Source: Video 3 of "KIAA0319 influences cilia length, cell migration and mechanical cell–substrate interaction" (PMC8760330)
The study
The authors use CRISPR-Cas9n to knock out KIAA0319, a gene associated with dyslexia, in human RPE1 retinal pigment epithelial cells, and compare wild-type and knockout cells for cilia, migration and the forces they apply to their substrate.

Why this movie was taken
It shows one wild-type RPE1 cell at high frame rate; a knockout cell was filmed the same way for comparison. The cell sits on an ERISM sensor, a soft elastomer between two flexible, semi-transparent gold mirrors, in which local deformation is read out optically. Left: phase contrast. Right: displacement map of the same field, Fourier-filtered to remove broad deformation from overall contractility and keep fine detail. Colour gives vertical displacement (bar from 10 to -30, unit not printed): red is substrate pulled up, green to blue is substrate pushed down, and yellow is near zero. No fluorescent marker is shown. Frames are 5 s apart for about 12.5 min; the clock shows minutes:seconds. Scale bar 20 µm.

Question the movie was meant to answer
Where does a single cell deform its substrate on a fine scale, in which direction, and does this change over minutes?

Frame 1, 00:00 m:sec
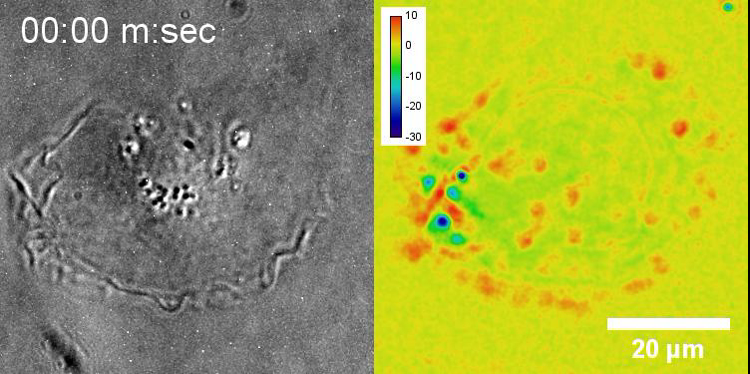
A single human RPE1 epithelial cell lies spread on a soft elastomer, gripping it through integrin-based adhesions. In adherent cells generally, myosin II tensions actin bundles anchored at these adhesions, while actin polymerisation drives lamellipodia and ruffles outward. Because bundles rise from the adhesions into the cell body, contraction can lift the substrate at the rim while the cell presses down further inside. Actin-rich structures such as podosomes can also push down locally. The filtered map removes the broad contractile dent, so the movie asks where these small pulls and pushes lie and whether they persist over minutes in a cell with intact KIAA0319.

The cell is already well spread, about 50 µm long, with folded, ruffle-like membrane along much of its margin and refractile vesicles or granules clustered centrally, probably near the nucleus. It pulls up at discrete patches around the periphery, probably adhesion sites, and more weakly at scattered spots beneath its body. Its strongest pushes are confined to one end, where about five indentations, each some 2-3 µm across, sit just behind the ruffled edge, interspersed with upward pulls. Podosome-like protrusions or the downward side of adhesion-driven twisting could explain them; without an actin or adhesion marker, their identity remains open, and one frame cannot show direction of migration.

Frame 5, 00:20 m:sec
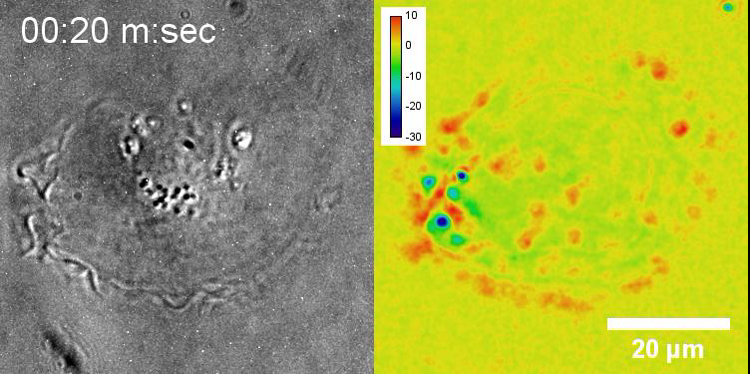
The cell remodels its ruffles within seconds while its grip on the substrate barely changes. Along the margin opposite the indented end, a sharply kinked fold straightens by 10 s and has nearly vanished by 20 s, probably as its actin disassembles or the membrane flattens back onto the cell. At the indented end, crossing folds separate and rearrange, and new short folds stand out along the adjoining edge.

Beneath this activity, the pulling patches stay in place, including those near the lost ruffle, and the cluster of about five indentations keeps its positions and nearly the same depths. These ruffles therefore probably lift free of the substrate and transmit little vertical force, whereas more stable adhesions and actin bundles sustain the pulls. The steady indentations make direct pushing by individual ruffles unlikely, but 20 s is too short to distinguish podosome-like structures, which in other cells last minutes, from adhesion twisting. The central granules also hold their arrangement, so the cell body is not visibly moving yet.

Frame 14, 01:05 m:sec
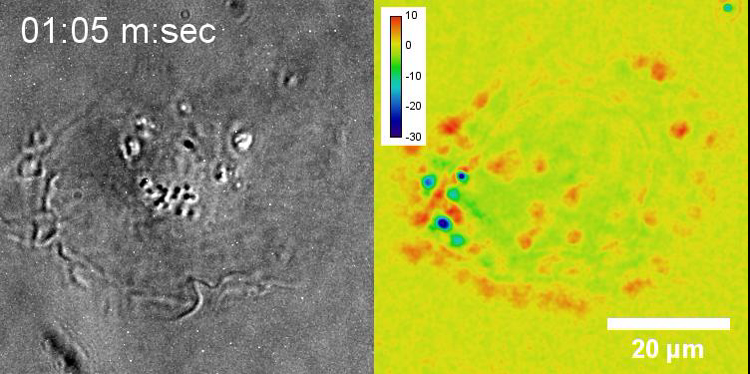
The cell keeps rebuilding its ruffled margin while leaving its main grip in place. Along the flank next to the indented end, a nearly continuous fold puts out a side branch by 00:30, and by 00:50 this has become a curved, hook-like fold projecting outward. Closer to the indented end, the edge fold breaks into short pieces, while a hooked fold gives way to several small ones. Local cycles of actin assembly and disassembly, with retraction of the membrane, probably drive this turnover.

The pulling band beneath the hooked fold hardly changes, strengthening the view that ruffles carry little vertical load. The indentations also stay put, but they are not static: the deepest eases by about a quarter between 00:25 and 00:45, losing its broad surrounding depression, then regains its depth by 01:05. The site between it and the upper-corner push loses about a quarter of its depth by 01:00 and partly recovers, while the neighbour nearer the flank and the upper-corner push hold or deepen slightly. The cell is probably adjusting force separately at fixed sites, through either podosome-like pushing or changing tension on nearby adhesions.

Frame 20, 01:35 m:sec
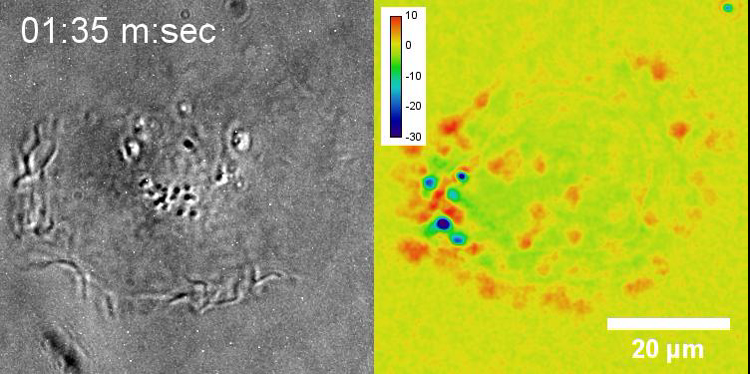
The cell is now shifting some of its grip as well as its ruffles. At the corner between the indented end and the flank, a short fold at 01:10 lengthens outward into a smooth arc by 01:25, probably driven by local actin assembly. The pulling patch beneath it strengthens over the same period. Along the flank, the hook folds back into a braid of short ridges while the pulling band thins and breaks into separate patches. The earlier view that ruffles carry little load therefore needs softening: some edge activity may accompany loading or unloading of nearby adhesions, though this could be coincidence. By contrast, a bold fold that rises and collapses at the indented end between 01:25 and 01:35 leaves no matching mark.

The indentations hold their positions, but the deepest broadens and its neighbour nearest the flank deepens. Pushing there is probably being adjusted at fixed sites, perhaps balancing the stronger pull alongside; this does not separate podosome-like protrusion from adhesion twisting.

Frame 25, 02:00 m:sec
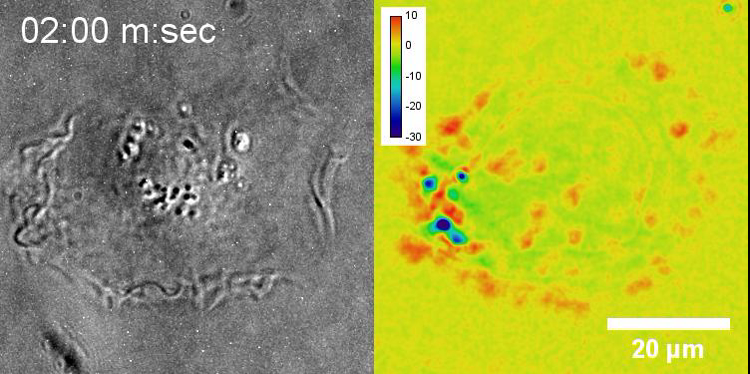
The cell now ruffles at the margin opposite the indentations, which had been quiet since its early fold vanished. A short hook at 01:40 becomes a bold fold about 10 µm long by 01:50, then separates into two roughly parallel ridges; another fold persists on the adjoining edge. Most of the lengthening happens within 5 s, so a strip of lamellipodium probably lifts almost together, rather than one ruffle growing from its tip. The pulling patches around it hardly change, suggesting that this edge lifts without reloading its adhesions.

The corner arc also reshapes into a sharp fold, then collapses by 01:55, yet the strengthened pull beneath it remains. That weakens the suggested ruffle–adhesion link, though an adhesion could outlast the ruffle that accompanied it.

Among the fixed indentations, the outer one deepens while the inner one next to it shrinks. Each site is probably regulated partly independently, which either podosome-like pushing or local adhesion tension could produce. With ruffles on opposite margins and the granules nearly still, the cell shows no clear direction of migration.

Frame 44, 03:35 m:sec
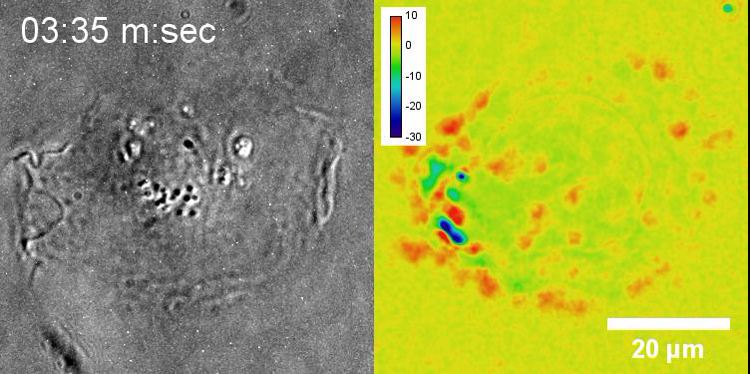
The cell now dismantles one of its focused pushes while it unloads and reloads another. The upper-corner indentation shallows from about 02:35, and by 03:35 its compact core has given way to a broad, shallow depression centred nearly 3 µm further in. The deepest site loses about half its depth between 02:40 and 03:00, then regains nearly all of it by 03:30, forming a closely joined deep pair with its neighbour nearer the flank; the small pull along their outer side strengthens. The site between the deepest and upper-corner pushes does the opposite, deepening by 03:00 and then shallowing, while the small innermost one persists. The earlier picture of steady sites therefore needs revising: individual pushes can lose focus or recover within about 30 s, each on its own schedule. Podosome-like disassembly would fit, but the paired push and pull equally suits changing tension on a tilting adhesion.

Nearby ruffles fold inward into a loop, perhaps lamella folding back, but without a clear match to each force change. The flank ruffle flares, then fades; from about 03:00 a gap in its pulling band becomes a faint push, suggesting local adhesion unloading. Most other pulls persist.

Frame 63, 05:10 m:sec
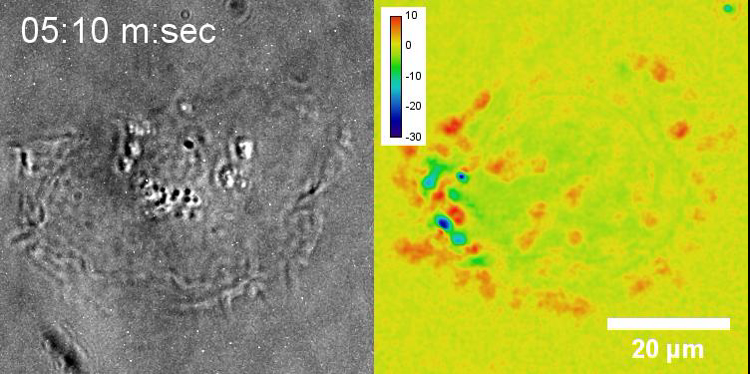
The cell is now releasing the deep paired push it built earlier and spreading its pushing over nearby sites. The member nearer the flank weakens steadily from about 04:05 and is about half as deep by 05:10, while its partner shrinks but stays deep. The small pull against their outer side fades in step with it. This joint decline favours mechanically coupled push and pull, as on a tilting adhesion, though a podosome-like core ringed by adhesions could behave similarly. Meanwhile, a faint push toward the flank sharpens by about 04:35, and the upper-corner site regains some depth within its broad depression, so it was not permanently dismantled.

Along the flank, the faint push that had opened in the pulling band deepens until 04:05, then disappears within 5-10 s. The adjoining pull drops by about a fifth at the same moment, and a weak pull fills the gap. So abrupt a paired loss suggests an adhesion or actin bundle slipping free rather than tension fading slowly, though nothing here identifies it. Ruffles turn over faster: the loop is gone by 04:05, and a bold fold on the opposite margin rises by 04:40 and fragments by 04:55, without comparable force changes.

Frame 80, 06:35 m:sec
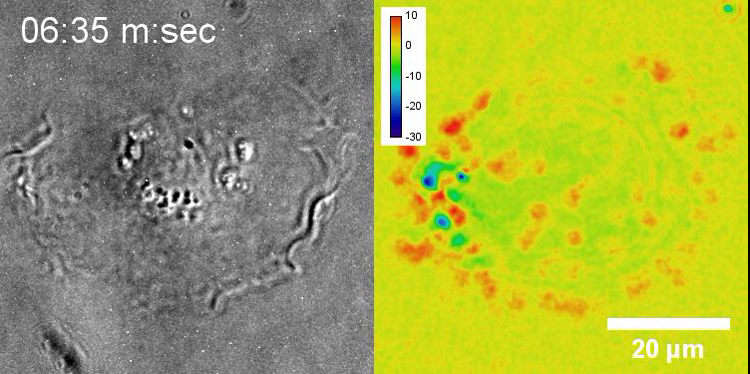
The cell is moving its focused push back to a site it had let go. The broad, shallow depression at the indented end regains a compact, deep core by 05:40, deepest near 06:00, and still holds it at 06:35, although shallow pushing remains around it. A pull at the margin just outside this corner strengthens by about a third over the same time, again as if push and pull were coupled. The remaining deep member of the old pair keeps its depth until about 06:20, then weakens, while its partner and the push toward the flank fade more gradually. Refocusing in nearly the same place suggests that an adhesion or actin scaffold survived and was reloaded. Because recovery precedes the deep site's decline, a simple transfer of load is unlikely, but podosome-like pushing and adhesion tilting both remain possible.

On the opposite margin, short ruffles join from 05:40 into a fold about 30 µm long, probably through coordinated lamellipodial lifting. Most pulls there persist; a faint patch farther out strengthens, possibly a young adhesion. Folds gather at the upper corner only late, after its pull and push began to build. The granule groups have crept roughly 0.5-1.5 µm toward the flank since the start, too little yet to call migration.

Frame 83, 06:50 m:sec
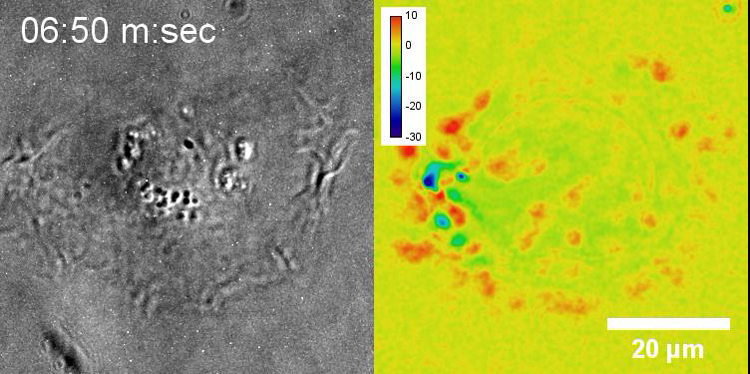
The cell takes down the long fold on the margin opposite the indentations within 15 s while keeping its grip beneath it. The fold thins and loosens along its middle by 06:40, splits into roughly parallel ridges by 06:45, and by 06:50 leaves only a short branched piece and an isolated remnant at the bend. Because it breaks up nearly in place rather than travelling toward the granules, local actin disassembly and a lifted sheet settling into pleats are more likely than rearward transport. Nearby pulls mostly persist, with one outer patch slightly weaker, again suggesting that this fold bore little vertical load.

At the indented end, the upper-corner fold also fragments, yet the refocused push deepens while the former deep-pair member keeps weakening. The two sites now change in opposite directions, so some load sharing is possible, although the earlier recovery of one before the other's decline still argues against simple transfer.

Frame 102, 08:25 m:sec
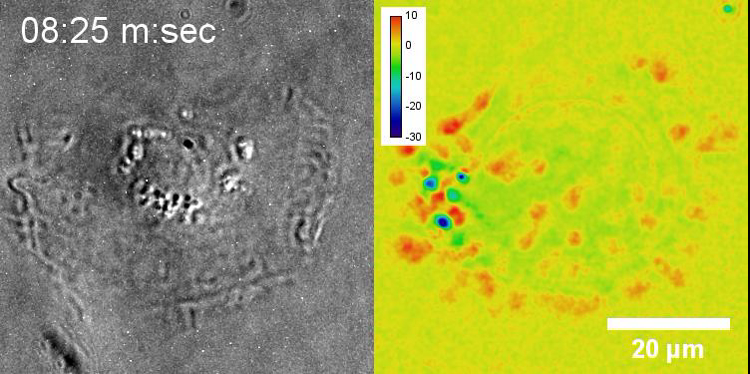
The cell shifts its deepest push back to the former deep-pair member. This site starts recovering by about 07:00-07:15 and is deepest by 08:25. The upper-corner push loses much of its core between 07:15 and 07:30 and its surrounding depression near 07:45; the marginal pull outside that corner weakens by about a third with it. Between the two sites, a smaller push deepens to a brief peak at 07:30, then halves by 08:00. The recovery again starts before the other site's loss, and several sites deepen slightly at the end, so shared tension is possible but strict transfer is not. The small innermost push persists. Repeated reuse of these places suggests a lasting adhesion or actin scaffold under fluctuating load, whether podosome-like or tilting.

On the opposite margin, the cell rebuilds a fold within about 30 s: a hook straightens by 07:20 and becomes a bold double ridge more than 20 µm long by 07:50. It persists, changing shape, until 08:15, then collapses within 10 s, with most nearby pulls unchanged. Just outside it, however, a faint pulling patch becomes a clearer band from 07:55, perhaps a young adhesion strengthening under the extended lamellipodium. Folds also rise along the flank and indented end, so protrusion still favours no single direction.

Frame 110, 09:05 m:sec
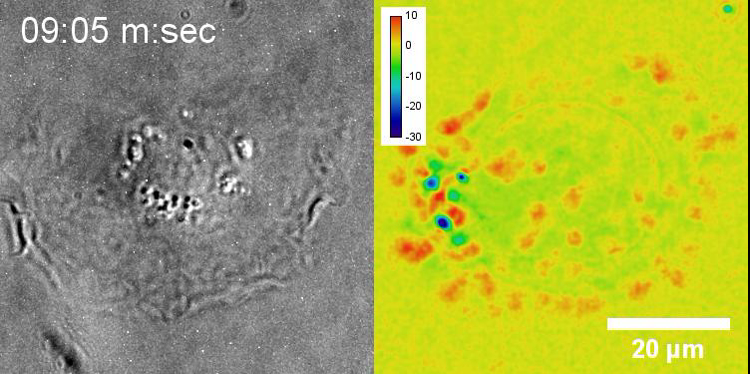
The cell raises and collapses a flank ruffle while reloading a nearby push. Low, broken ridges along the flank join by 08:45 into a wavy fold almost 30 µm long, lying slightly outside the earlier ridges. By 09:00 the fold has broken into faint pleats, some of them a little further in. A strip of lamellipodium probably lifted together, then lost actin support and partly folded back.

At the indented end, the old pair's member nearer the flank, almost spent since about 07:15, sharpens again after 08:45, while the deepest site stays deep and the upper-corner push holds. A neighbour can therefore gain load without the others losing it, which argues against a fixed load merely being passed around. A bold double fold rises at this end only by 09:05, too late to have started that push.

On the opposite margin, the strongest pull loses about a third of its strength between 08:25 and 08:40, just after the double ridge over that margin collapsed, while the band outside it holds or strengthens and a faint push appears between them by 08:50. The cell may be letting go of an inner adhesion as its grip shifts outward; one such coincidence cannot show that the ruffle's collapse caused it.

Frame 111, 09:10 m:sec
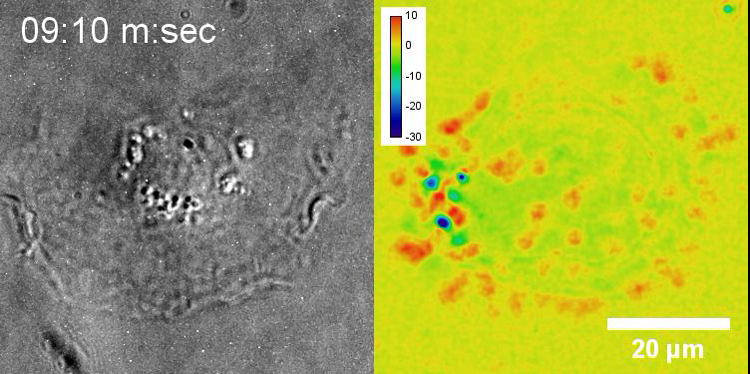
The cell loosens its newest ruffle at the indented end within 5 s, while its grip and main pushes hold. The bold double fold seen at 09:05 becomes a thinner, wavy, branched ridge reaching slightly inward, probably as its actin support weakens and the raised membrane crumples. A small faint fold near the upper corner also disappears, while the short fold on the opposite margin bends and the flank pleats re-form into a low ridge.

Underneath, the deepest push and the small innermost one persist, and the pulling patches barely change. The upper-corner push looks marginally shallower, too small a change over one interval to call unloading. Fast ruffle remodelling over steadier contacts again suggests that these folds carry little vertical load, although a delayed adhesion response could be missed in 5 s. The granules stay in place, so the cell body is not visibly moving.

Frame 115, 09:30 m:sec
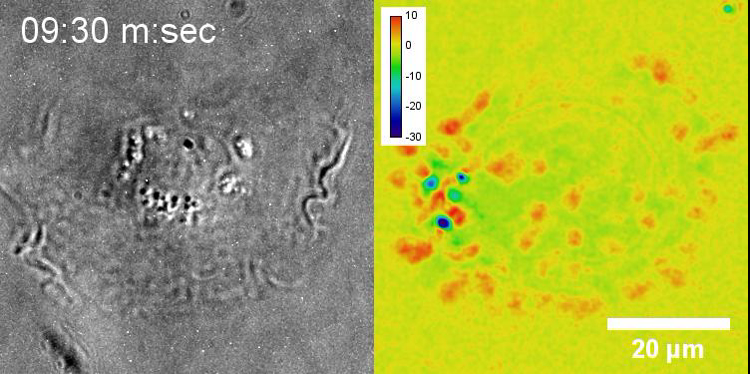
The cell extends a ruffle along the margin opposite the indentations, this time mainly by growth from one end. The short S-shaped fold curls outward by 09:20, continues along the edge by 09:25, and by 09:30 is a bold zigzag nearly 20 µm long. Its end advances about 10 µm in the last 10 s, close to 1 µm per second, so neighbouring stretches of lamellipodium probably lifted in quick succession, unlike the 01:50 fold, which lifted almost together. A small V-shaped fold just inside fades as the new ridge sharpens, perhaps absorbed into it. Nearby pulls change little.

The flank ridge meanwhile breaks into faint, scattered pleats, and the ruffle at the indented end splits into short pieces. Beneath that end, the old pair's member nearer the flank loses nearly half its depth by 09:30, less than a minute after it sharpened, while the deepest and upper-corner sites hold. This selective unloading supports partly independent control of neighbouring sites, but fits either podosome-like disassembly or falling tension on a tilted adhesion.

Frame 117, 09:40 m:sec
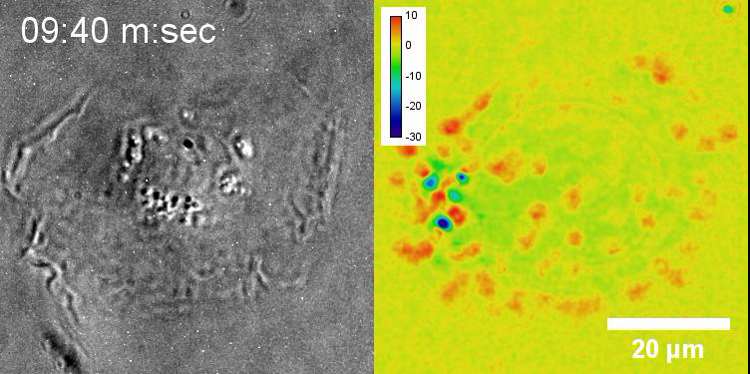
The cell raises a ruffle at the upper corner of the indented end in about 5 s, while its main pushes hold. Only a faint short streak marks this edge at 09:35, but by 09:40 a bold, bent double ridge about 20 µm long runs around it. A strip of lamellipodium probably detached and lifted almost together, with actin assembly already under way before the fold became visible. The ridge lies just outside established pulling patches, which persist and perhaps thin slightly, so its rise does not clearly load them.

On the opposite margin, the zigzag fold loosens by 09:35 into faint, roughly parallel pleats, probably as the raised sheet settles. The outer pulling band there separates into two patches by 09:40, possibly through local adhesion unloading, but one interval cannot establish a link to the collapse. Folds nearer the flank at the indented end meanwhile lengthen and join, so ruffling still favours no single direction.

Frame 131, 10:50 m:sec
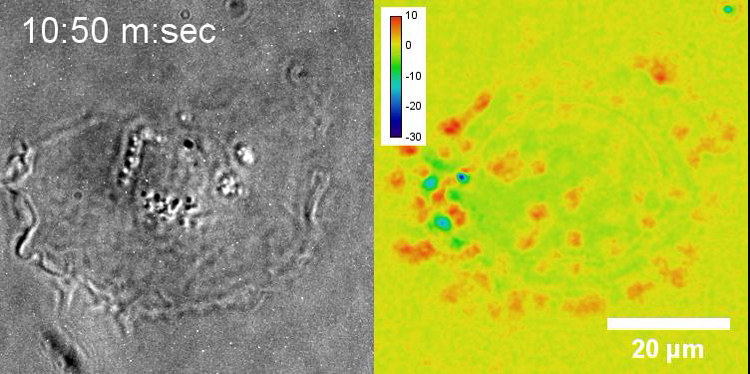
The cell now eases several focused pushes in turn. The deepest holds until about 10:05, then loses about a third of its depth by 10:20 and nearly half by 10:50. The upper-corner push follows 5-10 s later, falling by about a third between 10:10 and 10:30, and the weaker site between them shallows by a similar fraction by 10:50. Pulls beside these sites also weaken, consistent with a shared fall in local actomyosin tension, although partial disassembly of podosome-like structures could look similar. Control is still not uniform: the small innermost push stays sharp. At the flank corner, a small push that built up by 09:55 vanishes within 5 s at 10:05, another abrupt release, while the old pair's member nearer the flank faintly returns.

Ruffles at the indented end shrink to fragments by 10:15, then rebuild. A flank fold strengthens by 10:25 and spreads into branched pleats, which by 10:50 form an almost continuous ruffle with those around the indented end. Beneath the part nearest the indented end, the inner flank pull halves from 10:15 onward, while a weak pull rises about 7 µm farther out under the pleats. The cell is probably extending this stretch of lamellipodium and beginning to move its grip outward with it.

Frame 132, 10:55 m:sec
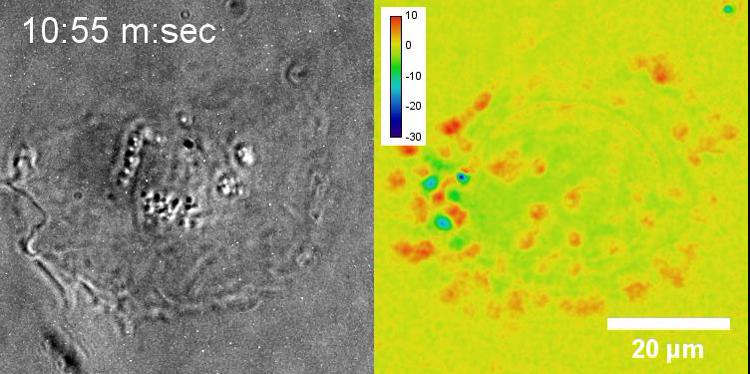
The cell reshapes its newly joined ruffle within 5 s while its main grip holds. At the indented end, the thick fold thins into a sharply kinked ridge. At the corner with the flank, branched pleats give way to a straight fold about 8 µm long, lying up to 2 µm outside the earlier ridge. The lamellipodium there probably pushed outward, or its raised sheet was pulled taut; one interval cannot separate these. On the opposite margin, an elongated fold more than 10 µm long breaks into faint fragments, probably as its actin support fails and the membrane settles.

The pulling patches and the deepest, upper-corner and innermost pushes barely change. The weaker site between the first two stays shallow: it looks slightly clearer than at 10:50, but the difference is no larger than its usual change between successive frames, so it does not show reloading. Fast ruffle remodelling over steady pushes again suggests that these folds carry little vertical load at this timescale.

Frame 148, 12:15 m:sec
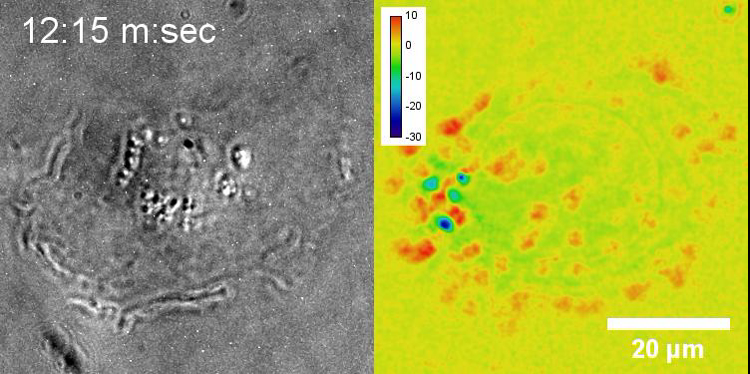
The cell reloads several focused pushes, starting about 11:25. The deepest site deepens steadily from then and is deepest at 12:05-12:10. The site between it and the upper-corner push stays shallow until 11:40, then nearly doubles its depth by 11:55, so a surviving scaffold is plausible. The upper-corner push weakens until about 11:20, then recovers to a peak near 12:00. A pull at the flank corner strengthens by about a third between 11:20 and 11:55, as does one just inside the deepest site, so a local rise in actomyosin tension on linked adhesions is probable, though podosome-like regrowth remains possible. Control is still not uniform: the push toward the flank fades as the others deepen.

Over the same period, a bold double ridge about 10 µm long rises at this end, then collapses by 12:15 without the pushes being lost. The flank rebuilds its ruffle repeatedly, ending with a straight double fold about 16 µm long. Its inner pull nearest the indented end falls almost to nothing by 11:50, while the patch about 7 µm farther out keeps strengthening beneath the advanced ruffle, so the grip there has probably moved outward. The granule groups now lie about 1.5-2.5 µm nearer the flank than at the start.

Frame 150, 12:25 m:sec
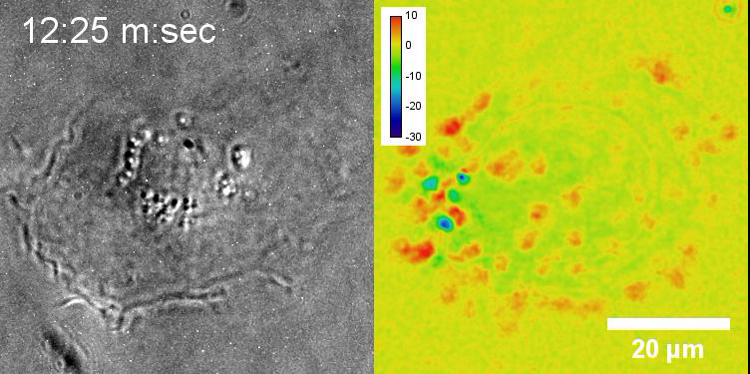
The cell links its flank ruffles into one edge while its deepest push starts to ease. The straight double fold thins by 12:25, and low folds bridge its outer end to a separate ruffle farther along, giving a nearly continuous line almost 30 µm long. A strip of lamellipodium there is probably lifting while the older, bolder part settles. At the corner with the indented end, a short fold bends into a smooth arc, and the neighbouring ridge thins and kinks. The small remnant on the opposite margin disappears over the same 10 s, probably as its raised membrane flattens.

The deepest push eases by about a sixth, while the upper-corner and innermost pushes hold, again favouring partly independent control. A small push appears at the flank corner, mostly in the last 5 s, beside the strengthened corner pull. It lies where a similar push came and went around 09:55, not at the old pair's site, so this place too may be reused, though a change this brief may not last. Most pulls hold their places. Across 12 minutes the cell has not translocated, but its granules have shifted about 2 µm toward the flank, where part of the grip has moved outward: a possible beginning of movement in that direction.

